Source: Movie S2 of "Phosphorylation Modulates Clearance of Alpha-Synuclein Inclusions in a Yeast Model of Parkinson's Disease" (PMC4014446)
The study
The authors express human alpha-synuclein (aSyn) fused to GFP in budding yeast, Saccharomyces cerevisiae, from a galactose-inducible promoter. They compare wild-type aSyn with mutants at serine 129, a site that can be phosphorylated.

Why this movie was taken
It follows live cells expressing the S129A mutant, which cannot be phosphorylated at this site; Movie S1 is the wild-type counterpart. Green is S129A aSyn-GFP. Red is NLS-TagRFP657, a nuclear marker, also induced by galactose. One panel shows a 3D confocal view inside a drawn box, printed as 23.79 µm wide, 11.58 µm high and 10.50 µm deep (z step 0.35 µm). Stacks were taken every 10 min for 18 h after switching to galactose, with some exceptions. No clock is printed, and the file has about 51 distinct frames out of 100, so the exact time of each frame and the span shown are unsure.

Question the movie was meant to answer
Where in the cell is S129A aSyn-GFP after induction, and does its distribution change with time?

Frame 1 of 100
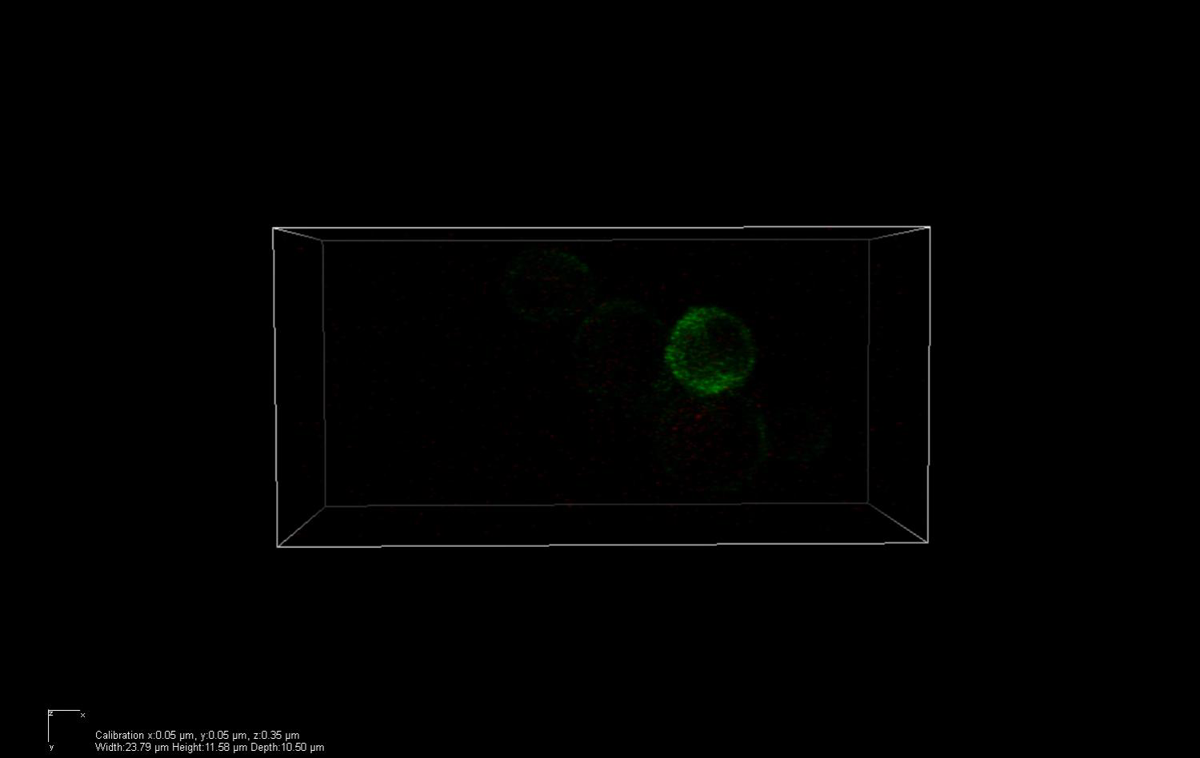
These budding yeast cells carry human aSyn-GFP under a galactose promoter. Galactose lets Gal3 pull the repressor Gal80 off Gal4, which then drives transcription of both aSyn-GFP and the nuclear marker. aSyn is made in the cytosol, and its N-terminal region folds into a helix on acidic membranes. In other yeast work it first coats the plasma membrane and, as its dose rises, gathers into cytoplasmic foci associated with clustered vesicles [PMC6484782]. Yeast kinases can phosphorylate S129 in the C-terminal tail; S129A removes that site, so the movie tests where the protein goes without this modification.

Induction looks early and very uneven. Four cells show only faint aSyn-GFP, mostly as thin partial rims, which suggests that the first protein is already at the cell surface. One neighbour is far brighter: signal fills its cytoplasm, is strongest along one side, and leaves out a round compartment, either vacuole or nucleus. It probably induced sooner or carries more gene copies, though a dying, autofluorescent cell is possible. NLS-TagRFP657 is very weak everywhere, but in the cell below the bright one its specks are clearly denser than in the other cells or the surroundings, so some marker is probably already present there, though autofluorescence could add to it. No cell shows distinct aSyn foci.

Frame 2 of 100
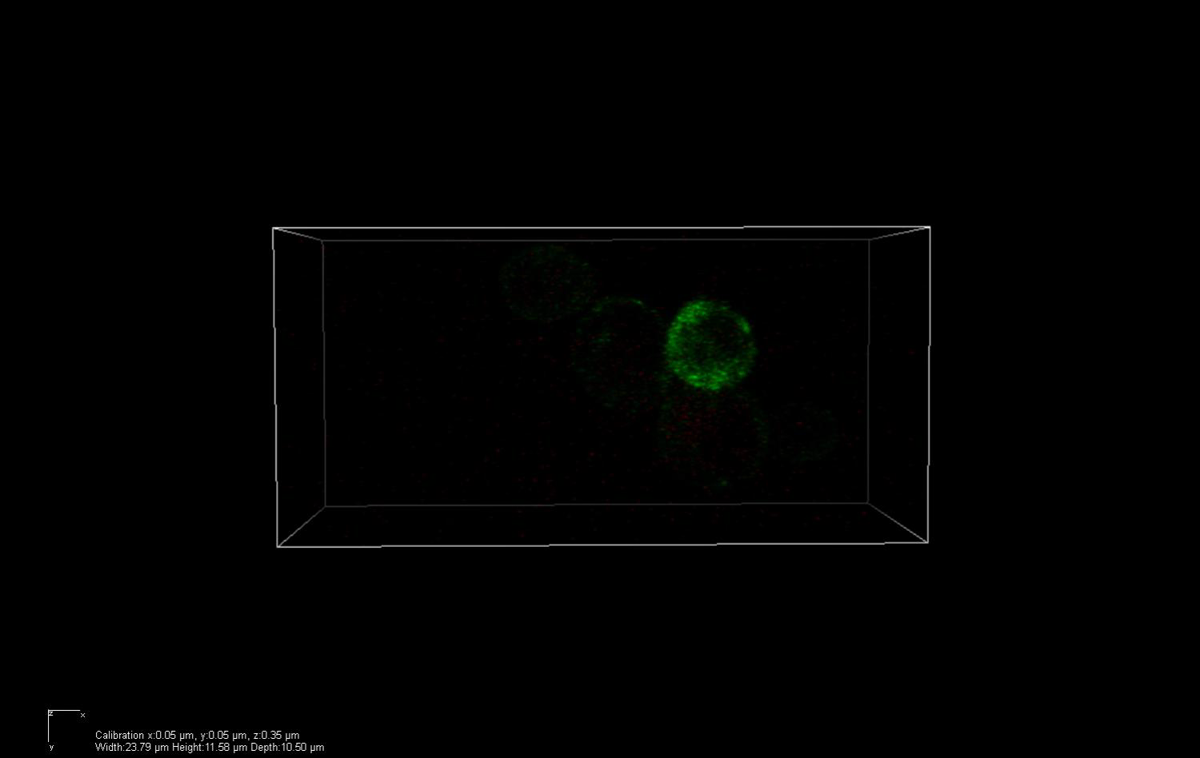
Induction is still in its early, low-output phase, and S129A aSyn-GFP remains mostly at the cell edge. The dim cells' rims are slightly more complete but barely brighter, as expected if a little new protein is binding the plasma membrane as it is made.

In the bright cell, aSyn-GFP now forms a thicker peripheral shell around a larger, more central dark compartment, with a dense patch on the side that was dim before. The compartment is probably the vacuole, which excludes cytosolic protein and can enlarge by fusion, although a slight roll of the cell would look similar. The patch, and small specks on the rims of two dim cells, could be local membrane enrichment, but they need to persist before being called foci.

In the cell below the bright one, NLS-TagRFP657 recurs and gathers more clearly in one region, as expected if the first marker is being imported into its nucleus.

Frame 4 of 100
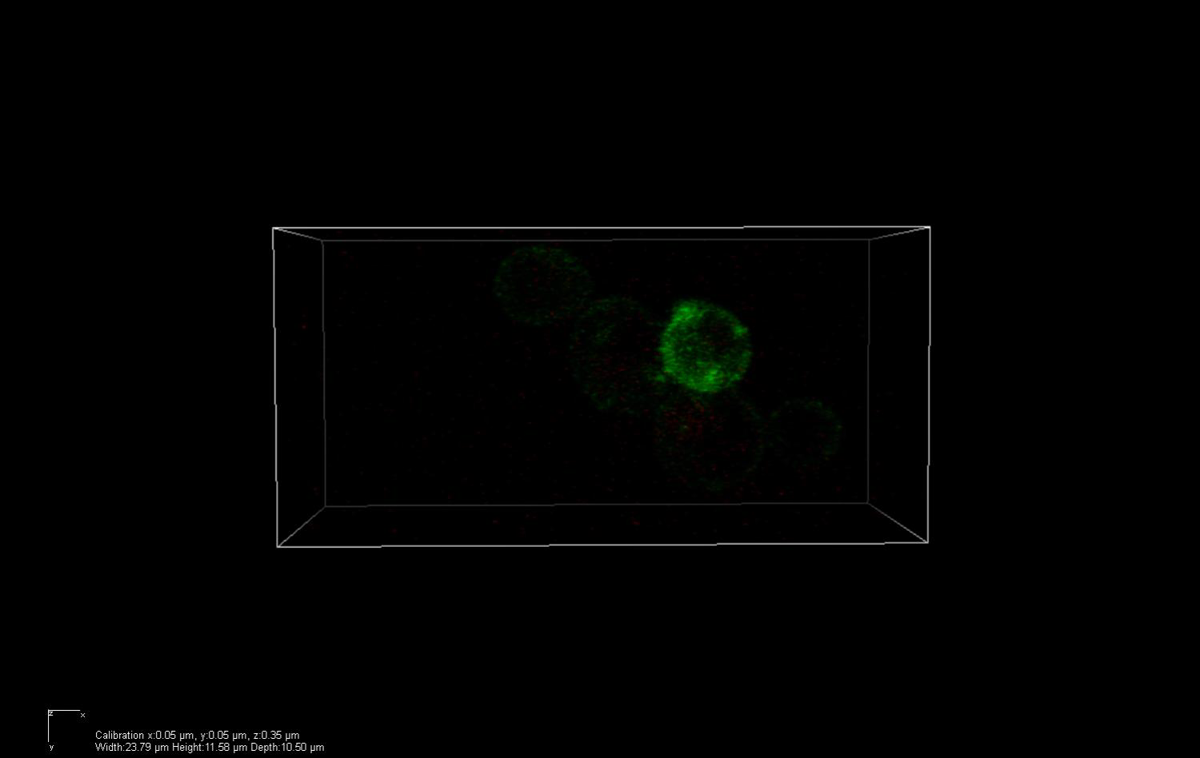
S129A aSyn-GFP is still being made slowly and stays mainly at the cell edge, with no convincing foci. In the bright cell, the dense patch on the once-dim side persists, and two broader peripheral regions are strong, one on a slight bulge of the outline. aSyn probably binds some stretches of membrane more densely, although thicker cytoplasm would look the same. The bulge could be an early bud, but it needs to grow to count.

The dark compartment in this cell is now smaller and off-centre, which weakens my suggestion of an enlarging vacuole; a changing shape or a roll of the cell fits better. The rim specks in the dim cells have not persisted as distinct spots, so they were probably noise or brief enrichment.

In the cell below, NLS-TagRFP657 again gathers in the same region, supporting early nuclear import. A weaker gathering in the dim cell beside the bright one may be the same process starting.

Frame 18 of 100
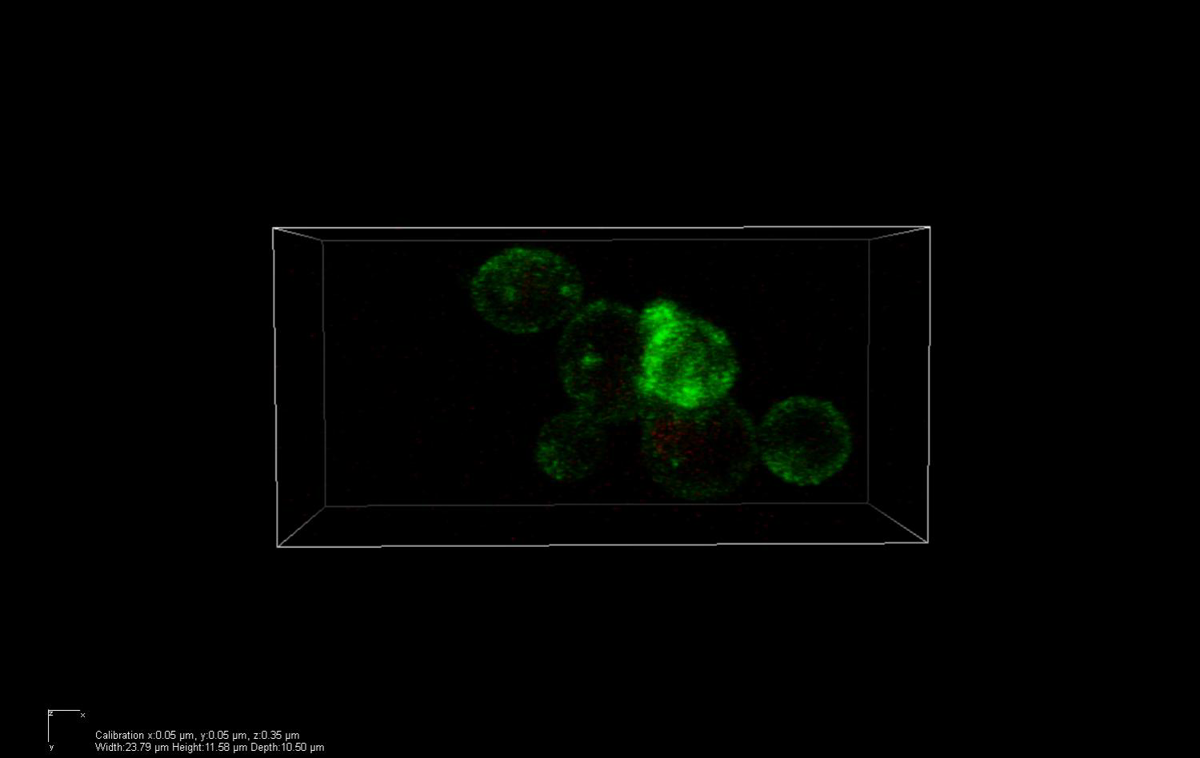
Galactose induction is now raising aSyn output in all the dim cells, and the first S129A foci appear while the plasma membrane is still loading. The rims brighten gradually and close into nearly complete rings, most clearly in the small far-end cell, which has no focus. In the cell beside the bright one, an internal spot emerges, strengthens and persists, so it counts as a focus; newer spots in the uppermost cell still need to last. Thus S129 phosphorylation is not required for focus formation. Rising dose probably drives aSyn onto clustered vesicles, though aggregation could look similar.

The far-end cell enlarges from roughly 2.8 to 3.4 µm across while pressed against the cell below and gains no nuclear signal, so it may be that cell's growing bud, still without a nucleus. Another small body enlarges beside the focus-bearing cell, probably its bud, with aSyn at its edge. The bright cell's bulge has also become more prominent, favouring a bud, although an overlapping cell remains possible. NLS-TagRFP657 stays gathered in the cell below and roughly doubles there, while total aSyn-GFP rises about fourfold, perhaps because the red protein is dim or slow to mature.

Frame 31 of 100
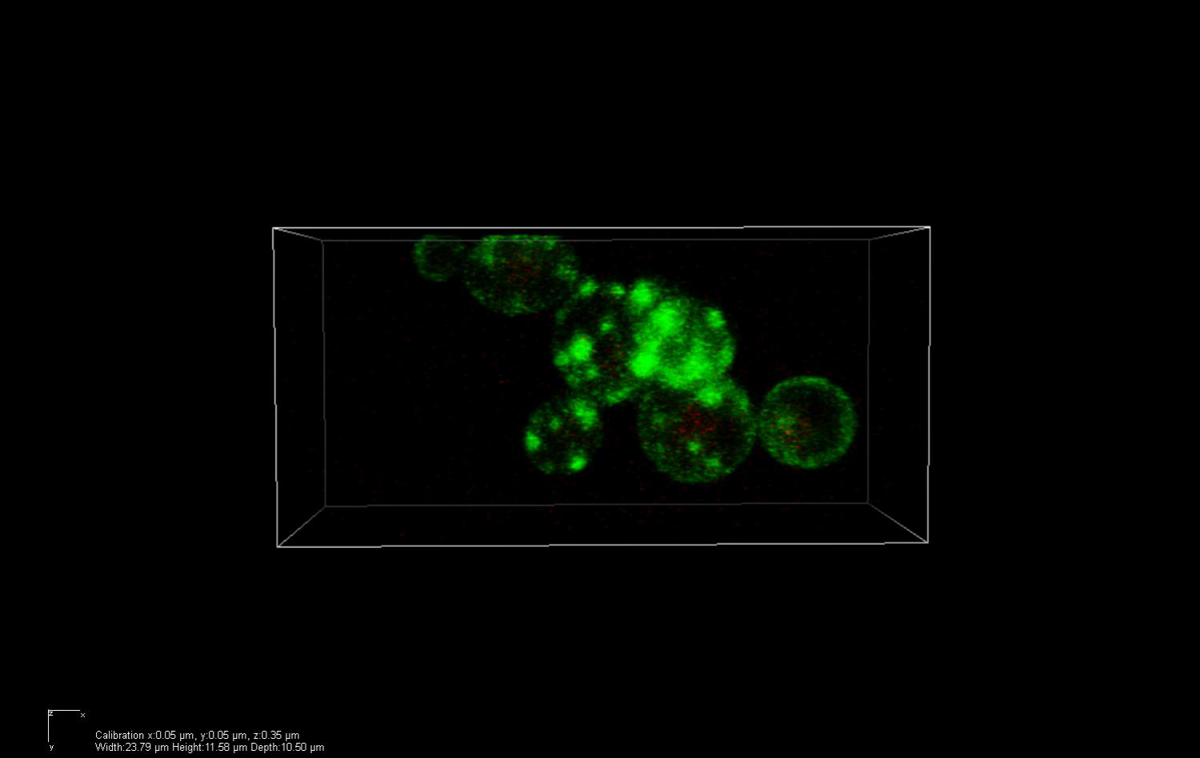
The cell below divides its nucleus into the far-end cell, which is therefore its bud. Its NLS-TagRFP657 mass first stretches toward the contact, then splits within one step into two masses facing each other across it, and these draw apart. Budding yeast divides its nucleus through the bud neck without breaking the envelope, so the far-end cell, marker-free until now, inherited its nucleus. The marker also strengthens gradually in the uppermost cell.

S129A aSyn meanwhile moves from mainly coating the membrane to forming many foci. In the cell beside the bright one, the first focus grows and others join it, many near the cell edge. Its probable bud first keeps an even rim, then quickly gains several foci; the cell below follows with smaller ones. More protein probably recruits or clusters vesicles, though aggregation is still possible.

The newly formed far-end daughter stays a nearly smooth ring with at most a faint internal spot, although its rim was among the strongest of the dim cells. It may still be below a threshold, or its vesicle supply or protein clearance may differ.

The uppermost cell grows a new bud, with aSyn at its edge but no clear foci, so these cells grow and divide while expressing aSyn. The bright cell's bulge has not enlarged and now resolves into dense patches, so my bud reading looks doubtful.

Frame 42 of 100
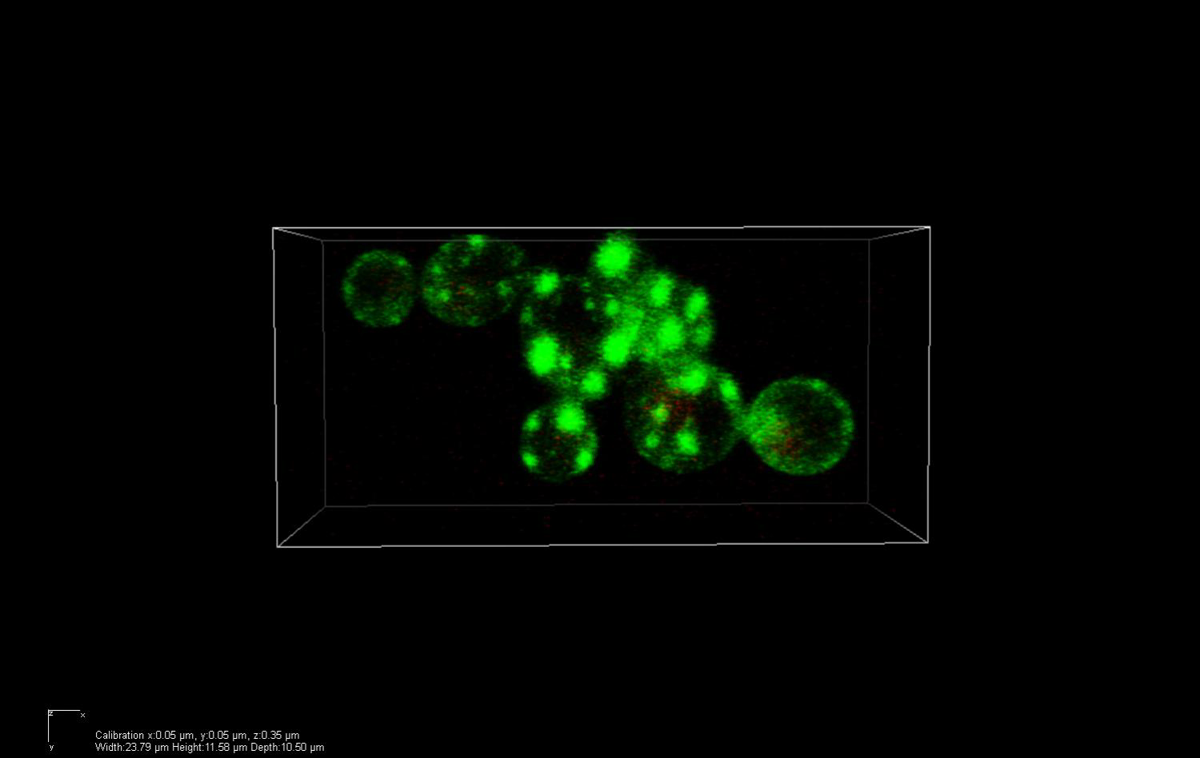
S129A aSyn is now consolidating into fewer, larger foci. In the probable bud, two neighbouring patches draw together into one compact, bright focus, while two smaller ones stay near the edge. In the cell beside the bright one, the main focus grows and a band along the membrane condenses into a spot. Foci probably grow by merging, as well as by recruiting new protein, as expected of vesicle clusters or aggregates. The bright cell's diffuse signal breaks up into separate foci, which suggests its cytosolic pool is being drawn in.

The uppermost cell gains small edge foci, and its bud enlarges strongly with a mostly even rim. Faint NLS-TagRFP657 now extends from the mother's nucleus across the neck into the near side of this bud, so nuclear division is probably under way there too. The far-end cell still lacks a compact focus, but aSyn gathers in a broad zone facing its mother, perhaps an early stage of clustering.

A dense body now stands out beyond the bright cell's edge, reopening my rejected bud reading, though a neighbour's focus could look similar. In the cell below, the nuclear marker strengthens by about two thirds, as continued synthesis and import would produce.

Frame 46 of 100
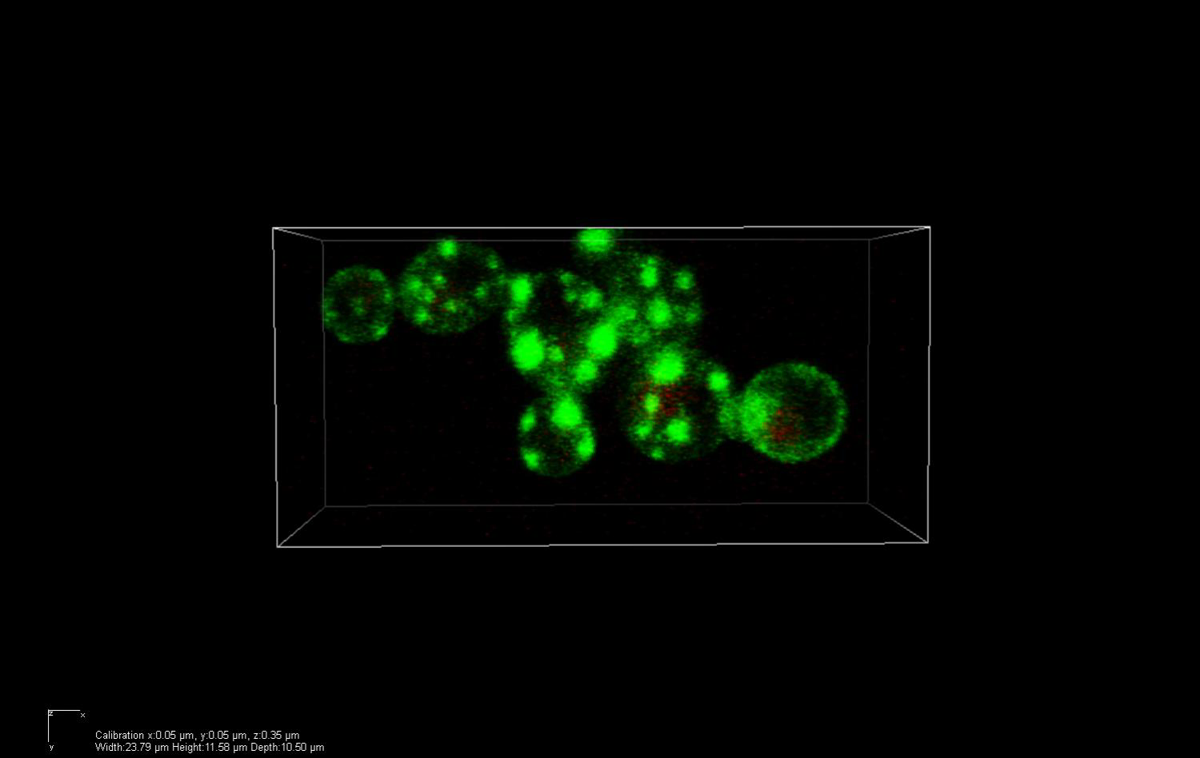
Most S129A aSyn foci now hold steady, while the far-end cell appears to start a bud. Its broad aSyn zone strengthens and extends into a small rounded projection toward its mother. This revises my early-clustering reading: aSyn is probably enriched where secretory vesicles and fresh membrane are delivered for polarised growth, although an overlapping edge of the neighbour could look similar. The cell still has no compact focus.

The uppermost cell gains foci, and its bud, no longer clearly enlarging, acquires small spots. The cell beside the bright one and its bud keep their large foci, suggesting durable assemblies. The bright cell loses much of its diffuse signal, but several foci also weaken, so recruitment alone does not explain it; degradation, reduced synthesis or drift out of the imaged volume could contribute.

In the uppermost cell and its bud, NLS-TagRFP657 now forms two separate masses, the weaker one inside the bud, so the bud has probably received its nucleus. The marker also becomes more concentrated in the cell below and the far-end cell. The main aSyn foci lie largely outside these regions.

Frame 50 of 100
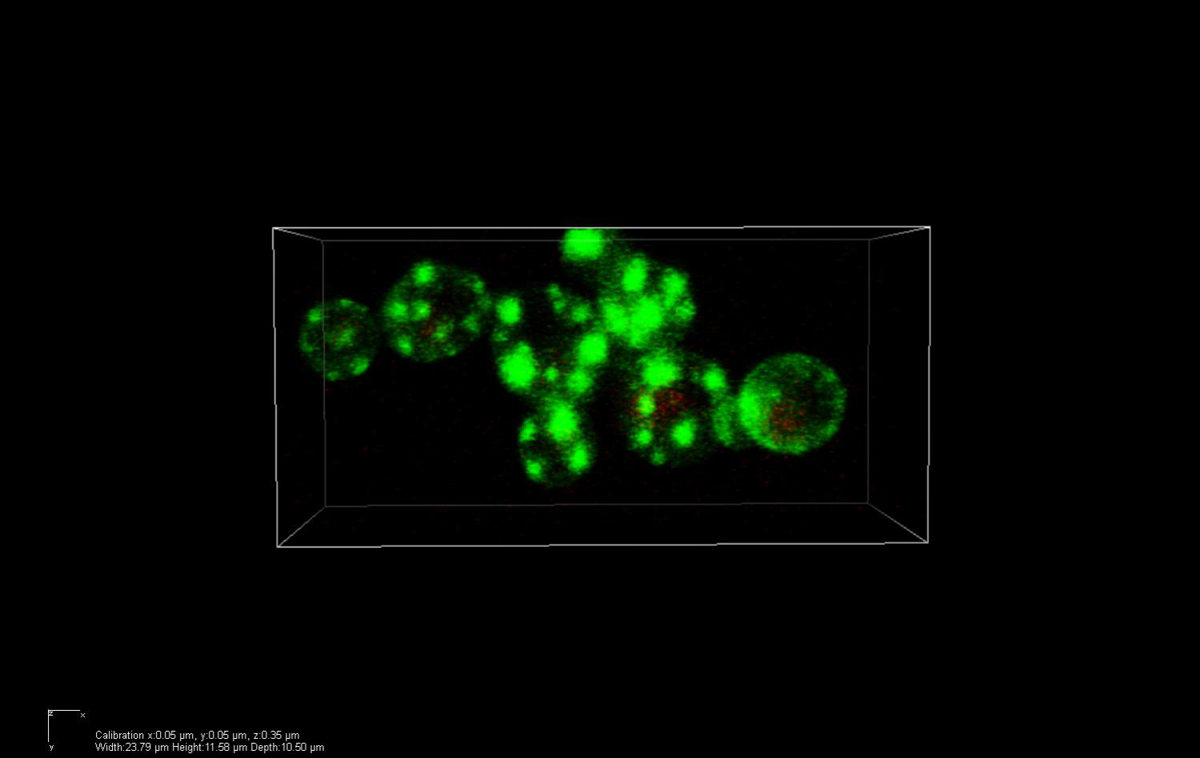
The established S129A aSyn foci persist as stable assemblies, while the far-end cell's projection becomes a more distinct rounded body, strengthening the bud reading. aSyn outlines this probable bud but stays densest in the mother just behind it, so enrichment is not confined to the growing tip; membrane overlap near the neck could add to it. Neither shows a compact focus.

The cell beside the bright one and its probable bud keep nearly the same large foci, including one near their junction. The uppermost cell's foci are a little clearer, and its bud's edge spots sharpen.

The bright cell and the dense body beyond it fade together, then rebound, with several of the cell's foci blending into one mass. Synthesis is unlikely to act that fast, so movement through the imaged depth is likelier, and my suggestion of degradation or reduced synthesis there loses support. True merging remains unproven.

NLS-TagRFP657 stays where it was.

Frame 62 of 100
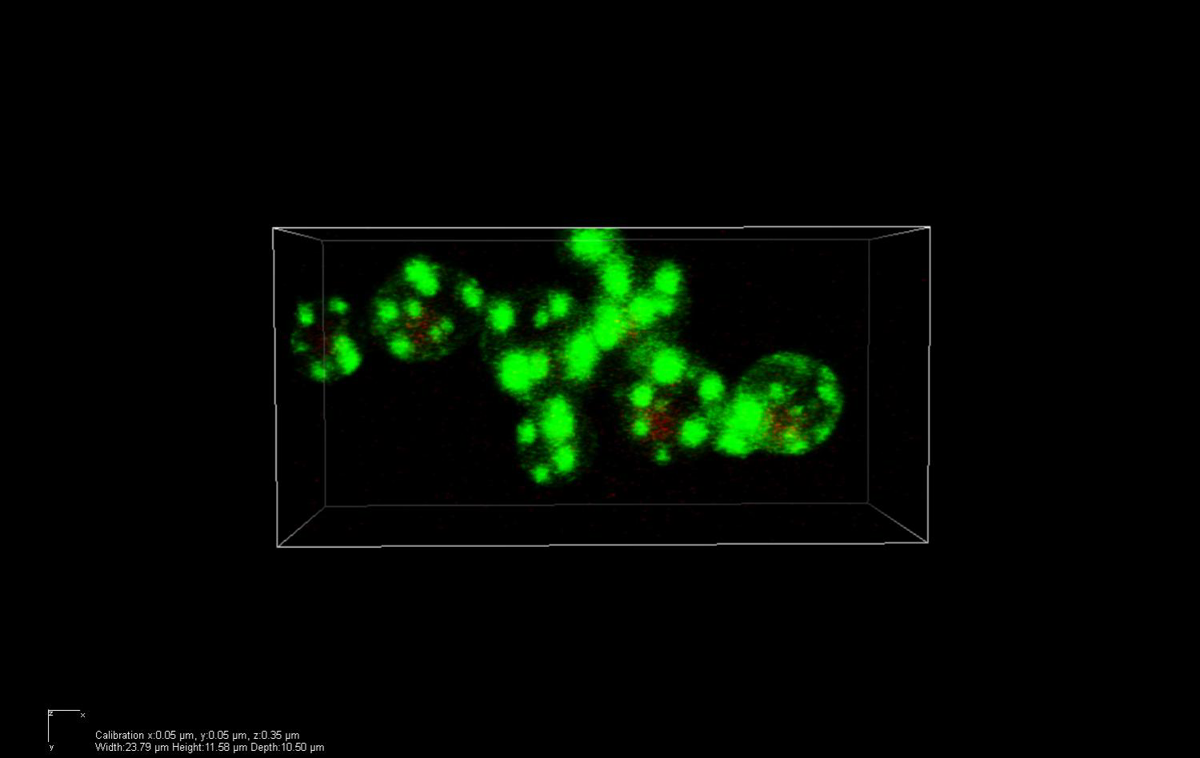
The far-end cell, the last with a smooth membrane coat, now forms S129A aSyn foci. Small spots appear on its rim, then the aSyn in its probable bud and at the junction condenses into dense masses while part of the ring stays. Its earlier smoothness therefore reflected delay rather than resistance, so a threshold it reached late is again plausible.

Elsewhere aSyn shifts further from membrane to foci. The uppermost cell's bud changes most: its edge spots grow into compact foci as its rim nearly disappears. Foci in its mother enlarge, and rims thin in the cell below and the cell beside the bright one, where a smaller focus touches the largest. Foci probably draw on the membrane-bound pool, although reduced synthesis could also thin rims.

NLS-TagRFP657 strengthens in both the uppermost cell and its bud, so foci have built up around a separate nucleus in each. It also emerges abruptly by the bright cell's foci, which rearrange into a chain; a nucleus there would make simple autofluorescent debris less likely.

